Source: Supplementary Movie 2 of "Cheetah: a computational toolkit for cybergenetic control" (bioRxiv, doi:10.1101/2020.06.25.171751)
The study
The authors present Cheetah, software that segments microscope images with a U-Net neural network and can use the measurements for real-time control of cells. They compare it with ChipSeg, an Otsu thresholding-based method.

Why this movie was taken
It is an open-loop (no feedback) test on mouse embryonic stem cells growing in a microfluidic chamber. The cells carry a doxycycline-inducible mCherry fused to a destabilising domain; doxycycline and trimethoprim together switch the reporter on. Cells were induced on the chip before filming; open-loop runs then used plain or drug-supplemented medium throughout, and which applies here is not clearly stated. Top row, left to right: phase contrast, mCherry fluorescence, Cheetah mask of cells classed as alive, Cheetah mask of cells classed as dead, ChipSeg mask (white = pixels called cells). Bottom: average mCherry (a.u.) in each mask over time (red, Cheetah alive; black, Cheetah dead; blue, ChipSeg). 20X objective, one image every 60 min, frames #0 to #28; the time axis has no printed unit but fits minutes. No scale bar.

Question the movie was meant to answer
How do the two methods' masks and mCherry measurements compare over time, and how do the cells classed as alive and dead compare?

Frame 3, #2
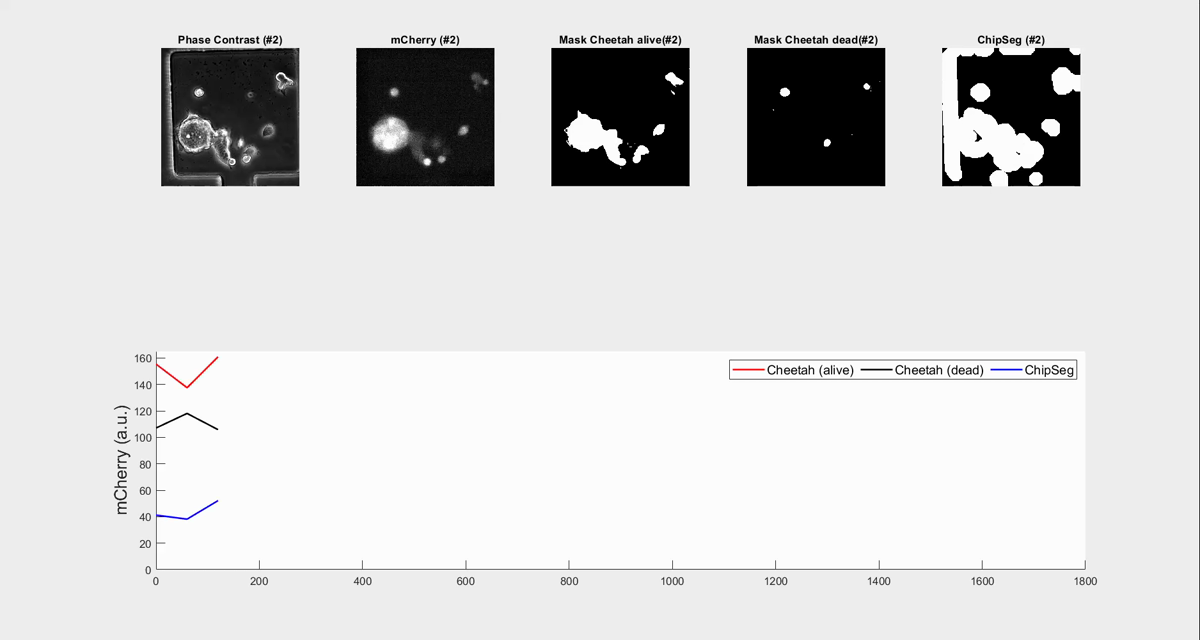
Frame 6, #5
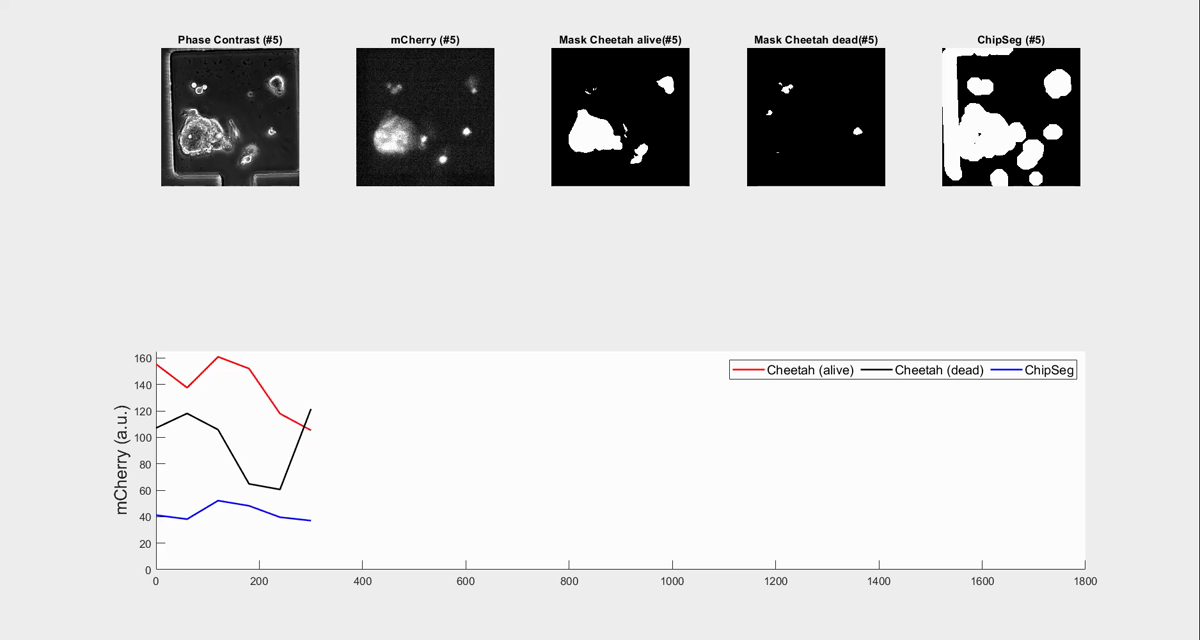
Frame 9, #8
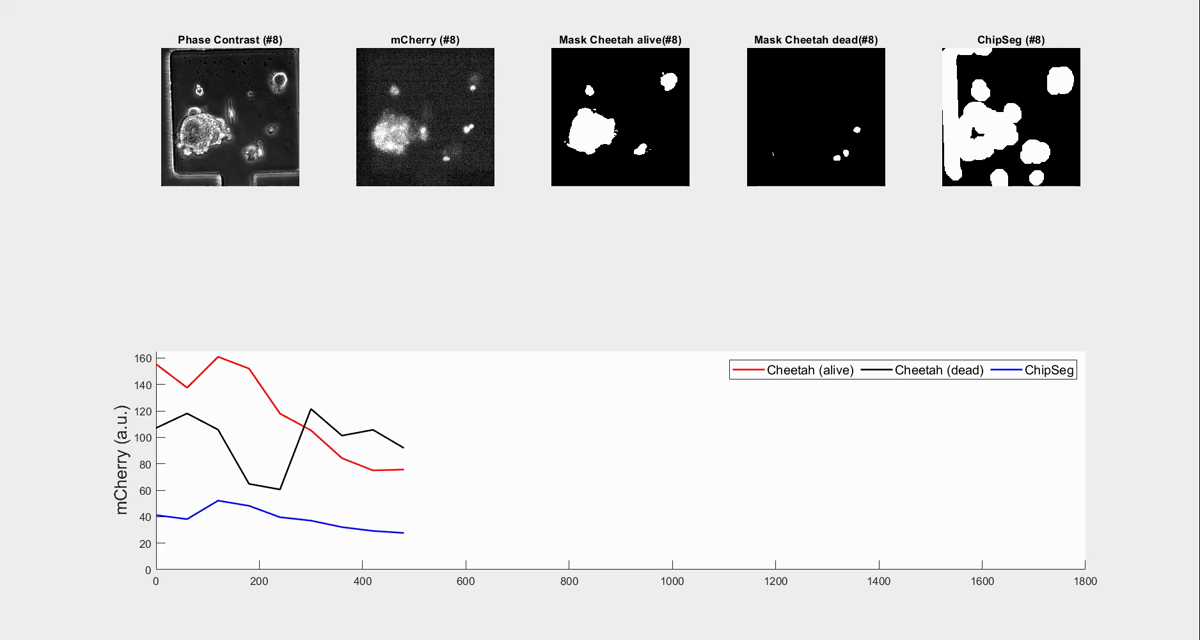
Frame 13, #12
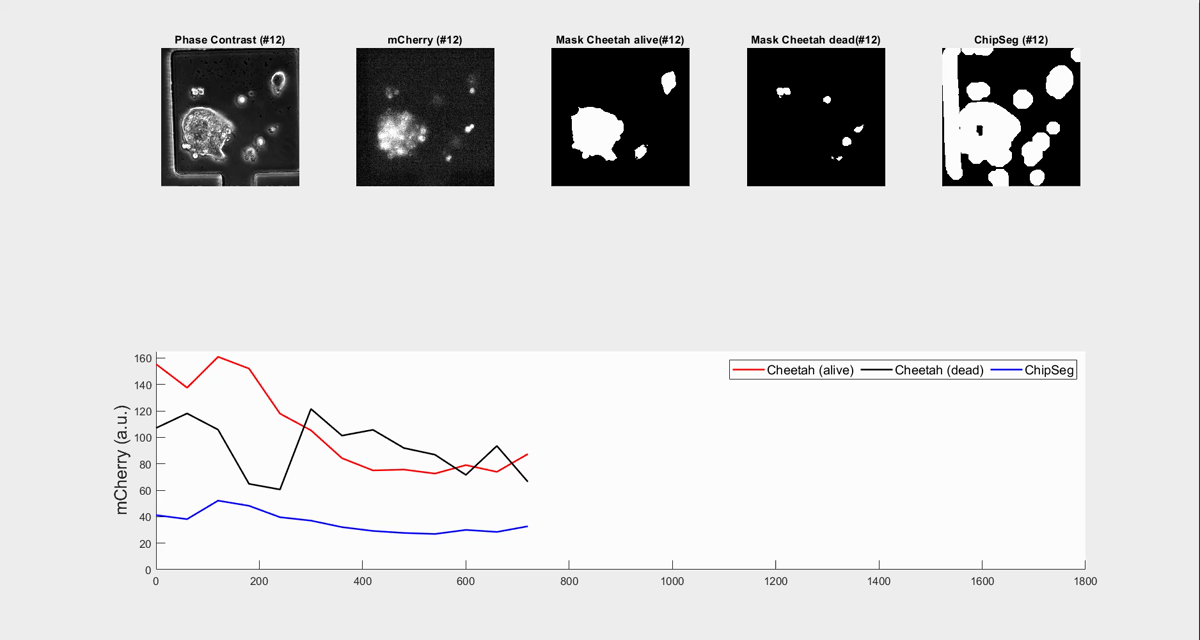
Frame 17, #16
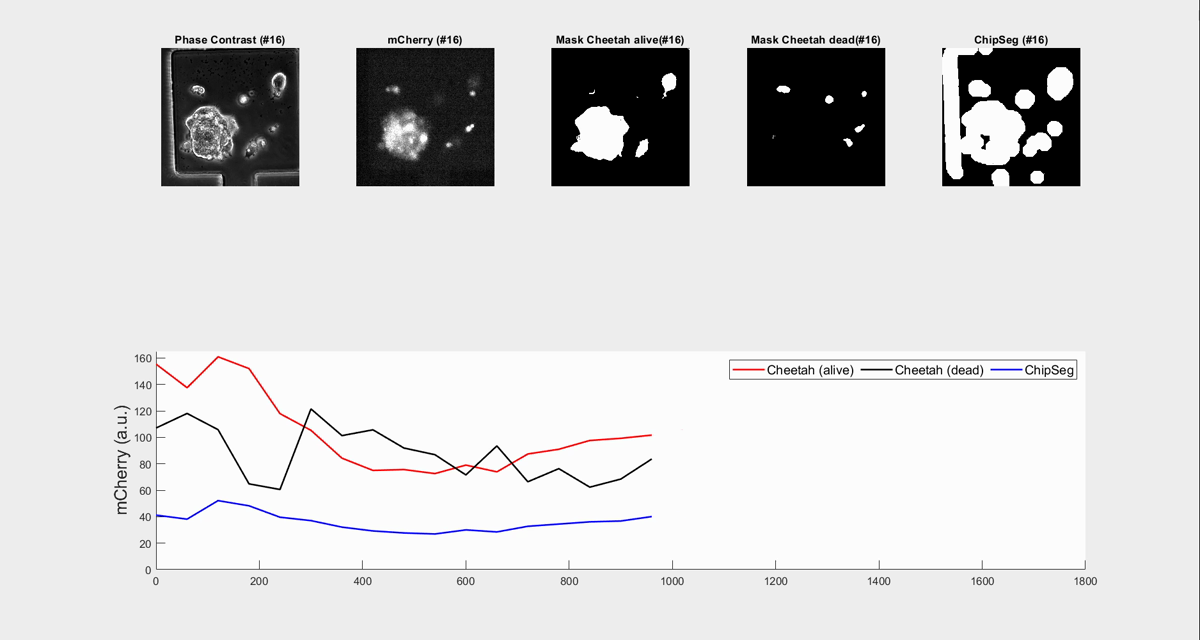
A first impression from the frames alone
Already-induced cells lose half their mCherry, then rebuild it, in a run described as having one unchanging medium. Seen: alive-class mCherry falls from about 160 (#2) to 75 (#7), stays at 73–79 to #11, and reaches 134 by #28; ChipSeg falls and recovers too. Notes: mean times area falls by about half and then rises about 2.4-fold, so the total changes and not only density. Known: constant drug should hold or approach one level, and constant plain medium should give decay alone. Inference: the effective input or the cells' capacity changed. Candidates are a temporary drug shortage at loading or a medium switch, stress that slows synthesis during chamber adaptation, or focus drift. The steepest loss (#3–#4) coincides with the colony giving up its ball shape, so geometry remains a partial confound.

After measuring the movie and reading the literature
Reporter dip and recovery, possibly a medium change
In one chamber of stem cells said to be in one constant medium, the red drug-switched reporter holds for about two hours, falls to half, waits and slowly returns; this looks more like drug being removed and given back than new cell behaviour, but no medium record exists to test it, and the paper already plots the curve.

These mouse embryonic stem cells make a red reporter only with doxycycline and keep it only with trimethoprim. Cells induced for a day should hold their level in drug and lose it in plain medium. In this one chamber they do neither. What decides the cause, a medium record, tracer-dye images or a second constant colour, is missing, so the cause below is inference.

The living-cell average stays near 150 for two to three hours, falls to about 75 by hour 7, sits there to hour 11 and reaches 134 by hour 28. The dip is in the images too. The fluorescence panels are auto-scaled, but background grain reveals the gain: colony brightness per unit of grain goes 41, 16, 30. The same measure reproduces the published curve of Movie S3 (r = 0.98). Colony sum and whole-panel total halve and return, so spreading alone does not explain it. Not every living cell follows: of three separable groups all three fade, but the small lower-right cells do not recover. Optics are not fully excluded: wall sharpness dips during the steepest fall, though not at the minimum, and the saturated core of a dead doublet brightens up to 1.6-fold while its rim does not.

Other chambers guide the reading. Plain medium removes the reporter for good in 3 of 3 panels; constant drug shows no comparable fall in 3 of 3 panels, two of which look like one colony. Two chambers with drug declared off and then on have a similar shape: Supplementary Figure 1D and Movie S3; a third closed-loop chamber does not. Correlation is poor proof, because a chamber that merely falls also correlates (0.78 against 0.97 over nine hours). Movie S3's input record starts at two hours with drug off. The earlier paper on this line calibrated for two hours in drug, then aimed at 50%, or 50 to 70%, of that level. Here the floor is 0.48-0.52 of the first three points, but the end, 0.89, exceeds 70%. The source paper reused older videos, yet calls this run open-loop.

My best reading, about 65%, is that drug supply to this chamber was interrupted, by programme or by accident. Stress under constant drug, optics and a changing cell population share the rest. The first reader was right about the pixels and probably right that the input changed, but 'living cells' should be narrowed to the colony and one small group. The curve is already Figure 2F, without comment in the passages read. Its use is a caution: do not take this trace as a constant-input reference.

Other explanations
1) Chamber adaptation or stress slowing synthesis under constant drug, about 13%. For: colony reshapes at the same time; Supp. Figs 3D and 4D are lowest at hour 4 (22 to 9; 60 to 43) before rising to 50 and 87; uneven recovery between groups fits cell-intrinsic differences. Against: those dips are within hourly scatter shared between chambers (r = 0.81 for hour-to-hour changes, eye-read); cells had already spent 24 h on chip. Missing test: constant-drug chambers with a tracer.
2) Geometry, focus or lamp, about 12%. For: steepest fall (#3-#5) coincides with reshaping and the lowest wall sharpness; no control for the fall; saturated core of the dead doublet also brightens up to 1.6-fold; plotted levels of what looks like one colony in Supp. Figs 2B and 4B differ by tens of a.u. early. Against: area-weighted and whole-panel totals also halve and recover; sharpness is normal at the minimum; the doublet's rim does not rise.
3) Change of cell composition, about 10%: non-recovering cells at lower right and recovering ones in the colony are compatible with it; not resolvable here.
4) Plain medium throughout: contradicted by recovery unless optical.
5) Bleaching: cannot explain recovery.

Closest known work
Nearest, opened: PMC6775159 (text in part; figures, movies and Supplementary Note not viewable). Same: mESC line, hourly sampling, 120-min drug calibration, relay control to 50% or 50-70% of that level; 80% reporter loss 8 h after inducer removal by flow cytometry. Differs: inputs declared, explicitly closed-loop. Within the source preprint, Supp. Fig. 1D and Fig. 3D/Movie S3 are the closest traces. Searches returned no paper on a spontaneous dip and recovery under constant drug, but they were few and match only titles and abstracts. Left as new: only that a trace already printed in Fig. 2F does not fit its constant-medium label.

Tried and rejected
Display auto-scaling as the cause: rejected; noise-normalised brightness agrees with the authors' trace, and the method reproduces Movie S3. Signal leaving the mask: rejected by panel totals. Focus drift as the whole cause: not supported, though sharpness does dip at #3-#5. Dead doublet as clean standard: only partly usable. Curve correlation as proof of a schedule: rejected, since non-recovering plain chambers also correlate. First S3 check in a check had wrong panel rows, discarded and redone in a check. Earlier paper's figures: not reachable.

